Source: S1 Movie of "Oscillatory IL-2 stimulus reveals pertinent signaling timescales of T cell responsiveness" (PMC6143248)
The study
The authors combine a computational model with live imaging of Jurkat cells (a human T cell line) to study how single cells respond to the cytokine IL-2, given constantly or in pulses, and how much cells differ from one another.

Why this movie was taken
It is a single-cell example of imaging under IL-2, given here as one bolus dose. The caption says 100 nM; the text citing the movie says constant 100 pM, so the dose is uncertain. The cell expresses STAT5 tagged with GFP (green), alongside unlabelled endogenous STAT5. STAT5 is a signalling protein acting downstream of the IL-2 receptor. Images were taken at 60x every 5 min in the brightfield, GFP and DAPI ranges; in the paper's microfluidic assay the DAPI-range dye is Hoechst, which labels DNA, but the caption does not name the dye here. Single panel, 9 frames, no printed clock; when IL-2 was added relative to the first frame is not stated. Scale bar 100 µm.

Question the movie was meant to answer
Does the distribution of STAT5-GFP within the cell change over time after IL-2 is given, and if so, how and when?

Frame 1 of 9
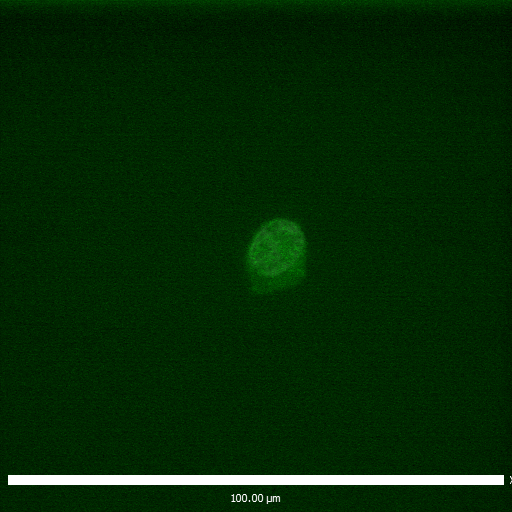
This Jurkat T cell reads IL-2 through surface receptors and carries the message to its genes with STAT5. From other work, IL-2 binding brings the β and common γ receptor chains together, so JAK1 and JAK3 phosphorylate the receptor and then the STAT5 docked on it. Phosphorylated STAT5 forms dimers that bind DNA and are held in the nucleus until phosphatases release them for export. Unphosphorylated STAT5 also shuttles (PMC6895884), so some nuclear protein is expected even at rest. The experiment asks whether IL-2 shifts this balance. STAT5-GFP reports where the tagged protein is, not whether it is phosphorylated, and the endogenous STAT5 sharing the pathway is unseen.

Here the nucleus, marked by the paler, mottled DNA-range signal (probably Hoechst), is an oval of about 13 by 10 µm and fills most of the cell, as is typical of a lymphoblast. The cytoplasm is a thin rim plus a wedge on one side. STAT5-GFP occupies both compartments: it fills the wedge diffusely and is already about 1.8 times as strong over the nucleus, although greater cell thickness there could exaggerate the difference. STAT5 is therefore not excluded from the nucleus at the start. In HeLa cells carrying the erythropoietin receptor, tagged STAT5A was spread nearly equally between the two compartments before stimulation (PMC13615974), so a nuclear presence alone would not be unusual at rest. Whether this is resting shuttling or an early response is open, because the time of IL-2 addition is unknown.

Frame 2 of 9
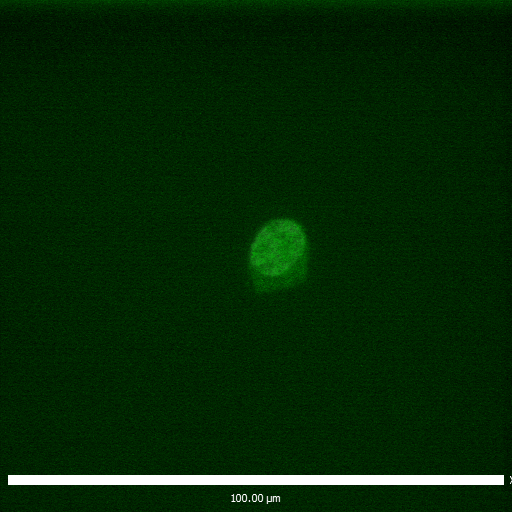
STAT5-GFP becomes more concentrated in the nucleus. Within one 5-min interval the tagged protein rises by about 40% over the nucleus, while the cytoplasmic wedge stays as bright or gains slightly (about 10–15%), so the nucleus-to-cytoplasm ratio goes from about 1.8 to 2.2 and the nuclear edge stands out sharply. The selective nuclear gain fits import outpacing export. The cytoplasm does not visibly drain, however, and the total GFP signal of the cell goes up by about 30%, so moving protein from this wedge into the nucleus cannot be the whole story. Protein may have come from cytoplasm above or below the focal plane, or brighter excitation or a different optical section may have lifted both compartments. New synthesis is unlikely in 5 min, because GFP needs time to fold and mature. The GFP-filled nucleus stays about 11 µm wide and its edge is not sharper, so nuclear shrinkage or better focus does not explain the gain. The DNA image is an exact repeat of the previous one, so it cannot show whether the nucleus changed.

The likely cause is that receptor-bound JAKs are phosphorylating STAT5 and the dimers are being held on DNA. This makes an IL-2 response under way more plausible than resting shuttling alone, but a single step in one cell is not conclusive.

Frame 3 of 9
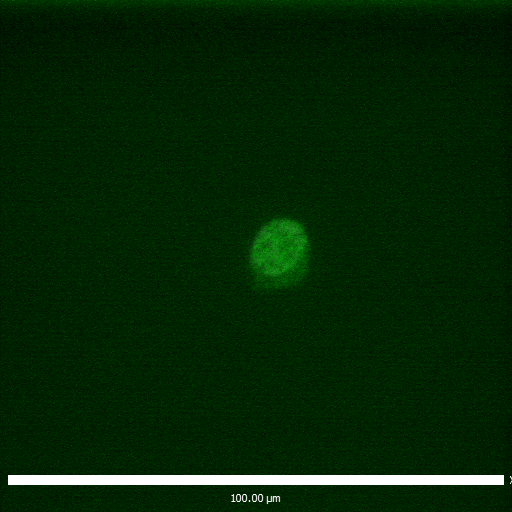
STAT5-GFP stays concentrated in the nucleus for a second interval, so the shift seen in the last frame was not a one-frame fluctuation. The nuclear signal is the same as before, and the cytoplasmic wedge stays less than half as bright as the nucleus. The visible rise therefore came in the previous 5 min, with nothing measurable added since. Import and retention are probably now close to balanced by dephosphorylation and export, with individual STAT5 molecules still cycling, though two intervals are too few to call a plateau.

The cytoplasm itself changes shape: the wedge shortens by about half a micrometre and its pointed corner rounds off and fades, while the GFP-filled nucleus keeps its width of about 11 µm. A T cell readily remodels its actin cortex in this way, so a thinner wedge could account for local dimming at its tip, and that dimming alone is not evidence of further import. A thin margin of DNA signal now lies outside the GFP on one side, because the nucleus has shifted by about half a micrometre while the DNA picture is still the same one as in the earlier frames.

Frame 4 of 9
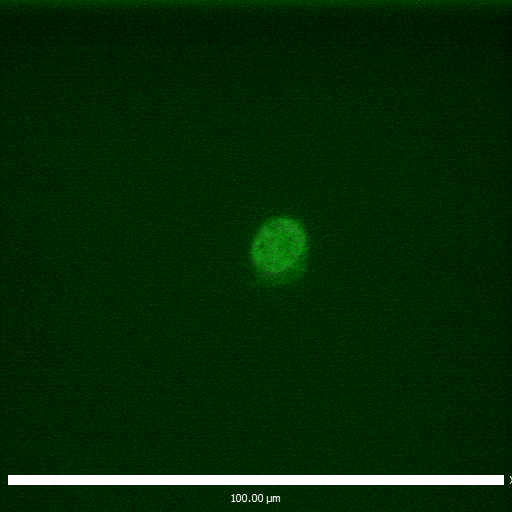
STAT5-GFP remains concentrated in the nucleus, now for at least 10 min since the accumulation first became clear. The nuclear signal is equal to the last frame, while the cytoplasmic wedge is still dimmer but far from empty, at about 40% of the nuclear level. This strengthens the idea of a fast rise followed by a near-plateau. From other work, STAT5 is dephosphorylated inside the nucleus by the phosphatase TC45, and STATs must lose their phosphate to be exported (PMC6895884), so a held nuclear level probably means that receptor-bound JAKs keep re-phosphorylating returning molecules. The tagged protein left in the cytoplasm fits such a cycle, in which only part of the pool is active at once, although endogenous STAT5 competing for the same receptors could also limit the shift.

The wedge shortens a little more as the cell shifts slightly, while the GFP-filled nucleus keeps its width. The steady nuclear signal therefore does not come from nuclear shrinkage concentrating the protein. Dim flecks within the nucleus recur in frames 1 to 4 and tend to fall where the DNA stain is weak, so they are probably real DNA-poor patches, perhaps nucleoli. STAT5-GFP is correspondingly stronger over denser DNA, as chromatin binding would produce, though leak of the DNA dye into the GFP channel could give the same match.

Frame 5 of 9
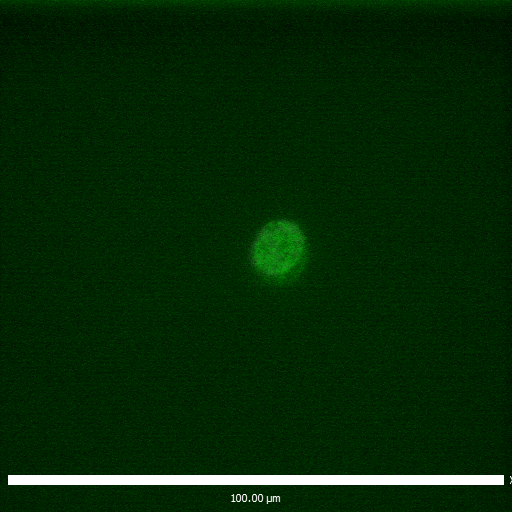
The nucleus holds most of its STAT5-GFP, now for roughly 15 min since the accumulation became clear, while the cytoplasmic outline rounds up around it. The nuclear signal is slightly lower than before, by about 4%, too little to separate export from bleaching or a small focus change. The cytoplasmic wedge shrinks to a narrow, blurred crescent and loses its remaining corner. The nucleus shifts about half a micrometre toward that side, and its GFP outline narrows slightly, from about 10.9 to 10.3 µm.

This shrinkage probably reflects the actin cortex pulling the cytoplasm in more evenly around or beneath the nucleus, or the cell tilting, rather than a new wave of import, because nuclear STAT5-GFP does not rise with it. The cytoplasm that remains still carries the tagged protein. If some of it now lies above or below the nucleus, it would add to the signal there, so a further fall in nuclear STAT5 could be masked. The near-steady level still fits continued receptor–JAK signalling balancing dephosphorylation and export.

The dim nuclear flecks partly keep their positions from the last frame, which supports real structure inside the nucleus rather than noise.

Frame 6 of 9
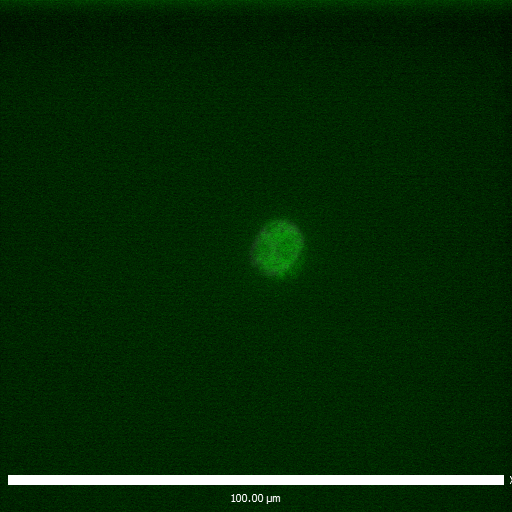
STAT5-GFP stays concentrated in the nucleus, now about 20 min after the accumulation became clear, and its level at the centre of the nucleus is much the same as in the last frame. A response that switched off soon after its rise would by now be returning tagged protein to the cytoplasm, and no such refilling is visible. Active JAKs are therefore probably still resupplying phosphorylated STAT5, although slow release from DNA could also help hold the level.

The GFP-filled nucleus itself now looks smaller and softer-edged: its width drops from about 10.3 to 9.3 µm in this interval, its margins blur, and the crescent of cytoplasm shrinks to a short, uneven remnant against one side. The whole cell loses about 13% of its GFP signal at the same time. Blurring together with narrowing suggests that the cell is rounding up or moving out of the focal plane, so that the nucleus is cut nearer its cap, although true nuclear shrinkage cannot be excluded. Import does not explain the lost crescent, since the nucleus does not brighten in step. The margin of DNA signal without GFP is wider because the GFP outline has pulled back from a DNA image that is still the same one as at the start. That outline no longer marks the nuclear edge, which makes the cytoplasmic share harder to judge.

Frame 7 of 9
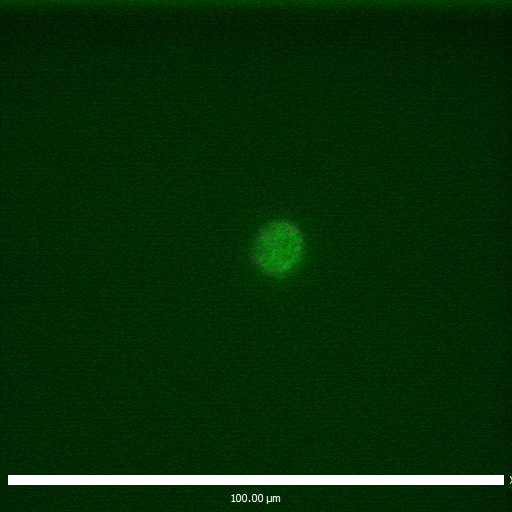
The nucleus still holds its STAT5-GFP about 25 min after the accumulation became clear, with no return of the tagged protein to the cytoplasm. Its central level is the same as in the last frame. From other work, T cells internalise IL-2-bound receptors within tens of minutes, and induced inhibitors such as CIS and SOCS proteins build up over a similar or longer time. If such feedback has begun here, it has not yet visibly tipped the balance toward export. Remaining or newly delivered receptors are probably still driving JAK activity.

The cytoplasmic remnant fades further to a faint fringe along one side of the nucleus, while the nucleus keeps its position and its blurred GFP outline narrows a little more, to about 9 µm. Without a matching nuclear gain, this again suggests rounding, tilt or loss of focus rather than import. So little cytoplasm is now separately visible that the nuclear-to-cytoplasmic balance can no longer be judged well, and a modest export could go unseen.

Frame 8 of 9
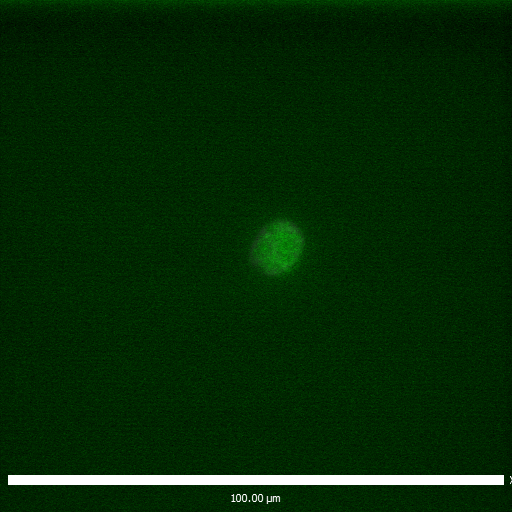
The nucleus keeps its STAT5-GFP, now about 30 min after the accumulation became clear, so whatever drives retention has not visibly failed. Its central level is equal to the last frame, which gives no sign of export. Exported protein should reappear in the cytoplasm, and none does, although hardly any cytoplasm is left in view to show it.

The last cytoplasmic fringe along the nucleus is now almost gone, leaving only a faint haze, and the GFP outline of the nucleus contracts slightly again. The cell is probably still rounding up or drifting out of focus, with its thin cytoplasm spread around the nucleus or outside the focal plane. The nucleus does not brighten as the fringe goes, so the loss is again not evidence of further import. The case for nuclear accumulation therefore still rests mainly on the early rise, when both compartments were visible, and on the steady nuclear signal since.

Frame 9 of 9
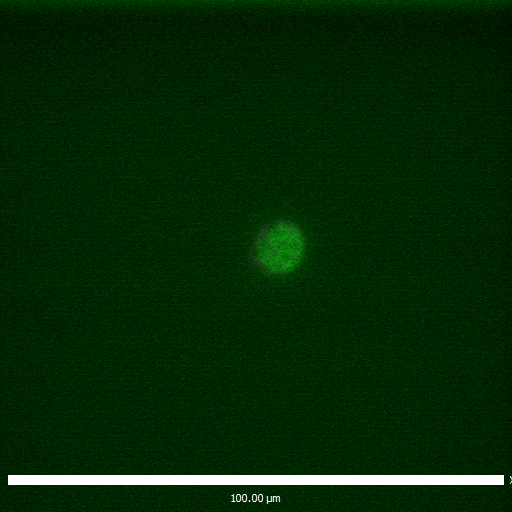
The nucleus retains its STAT5-GFP to the end of the movie, about 35 min after the accumulation became clear. Its central level is equal to the last frame and to every frame since about 15 min into the plateau, which argues against progressive export or strong bleaching at the centre of the nucleus. The tagged protein does not reappear in the cytoplasm, though little of it is in view. Continued receptor–JAK signalling, balanced by dephosphorylation and export, remains the likeliest explanation.

The GFP outline becomes slightly rounder, and the GFP-free DNA margin is wider on the same side because the GFP-filled nucleus has shifted by another 0.4 µm. The DNA image is one picture repeated throughout, so this margin is not a STAT5-free part of the nucleus. By GFP, the nucleus in view has narrowed from about 11 to 9 µm over the movie and its edges have blurred, most probably through rounding and focus change.

So STAT5-GFP does redistribute: its nuclear share rises mostly within one early 5-min interval, then stays high. The delay after IL-2 and the eventual shut-off remain unknown, and one cell without an untreated control cannot prove IL-2 caused the shift.

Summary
In this Jurkat T cell, STAT5 carries the IL-2 signal from surface receptors to genes. From other work, receptor-bound JAK1 and JAK3 phosphorylate STAT5, its dimers are held on DNA, and nuclear phosphatases release them for export (PMC6895884), so nuclear level reflects a balance of opposing fluxes. At 0 min, STAT5-GFP filled a cytoplasmic wedge and was already about 1.8 times as strong over the nucleus. By 5 min the nuclear signal had risen by about 40%, while the wedge did not dim, so the nucleus-to-cytoplasm ratio rose to about 2.2. Total GFP signal also rose by about 30%, so import from out-of-focus cytoplasm, or a change in illumination or optical section, must add to any transfer from the wedge. From 10 to 40 min the nuclear level stayed within about 7% of its peak, with no visible return to the cytoplasm. Continued JAK activity matched by dephosphorylation and export would explain this plateau, although the movie shows location, not phosphorylation. Meanwhile, the wedge shortened from 10 min, became a crescent by 20 min and had nearly vanished by 35 min. The GFP-filled nucleus also narrowed from about 11 to 9 µm, mostly between 15 and 30 min, as its edges blurred and the total signal fell. Cell rounding, tilt or focus change explains this better than further import. The DNA image is the same picture in all nine frames, so it cannot report nuclear size or movement.

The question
Partly answered. STAT5-GFP does redistribute: it becomes more concentrated in the nucleus relative to the cytoplasm, mostly between frames 1 and 2 (0–5 min), and remains so through frame 9 (40 min). Frames 1–3 are the best evidence, because nucleus and cytoplasm are both clearly visible, but the wedge does not drain as the nucleus brightens, so the amount moved cannot be stated. Later frames show that nuclear signal persists, but too little cytoplasm is in view to judge the ratio or exclude modest export. The delay after IL-2 is unknown because the addition time is not stated, and no shut-off is seen. One cell without an untreated control cannot show that IL-2 caused the shift, and the uncertain dose prevents linking speed to concentration.

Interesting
1. The cell loses its cytoplasmic wedge, and its GFP-filled nucleus narrows and blurs, after the nuclear rise. This could be cortical remodelling, perhaps linked to IL-2, stress from dye and light, or the cell leaving the focal plane. The change in outline is clear, its cause is not. Z-stacks with a membrane marker and DNA imaged at every time point, in cells with and without IL-2 and at lower light dose, would separate these.

2. The nucleus already contains much STAT5-GFP in frame 1. This could be resting shuttling, overexpression or an early response. I am fairly sure of the presence, though cell thickness could exaggerate the amount. Images before IL-2, with a JAK inhibitor or a phosphorylation-site mutant, would test it.

3. In the first four frames the dim flecks in nuclear STAT5-GFP tend to fall where DNA staining is weak. This could be STAT5 held on chromatin and sparse in nucleoli, or leak of the DNA dye into the GFP channel. I am moderately sure of the match, not of its cause. A DNA-binding mutant of STAT5-GFP, and cells with dye but no GFP, would decide.

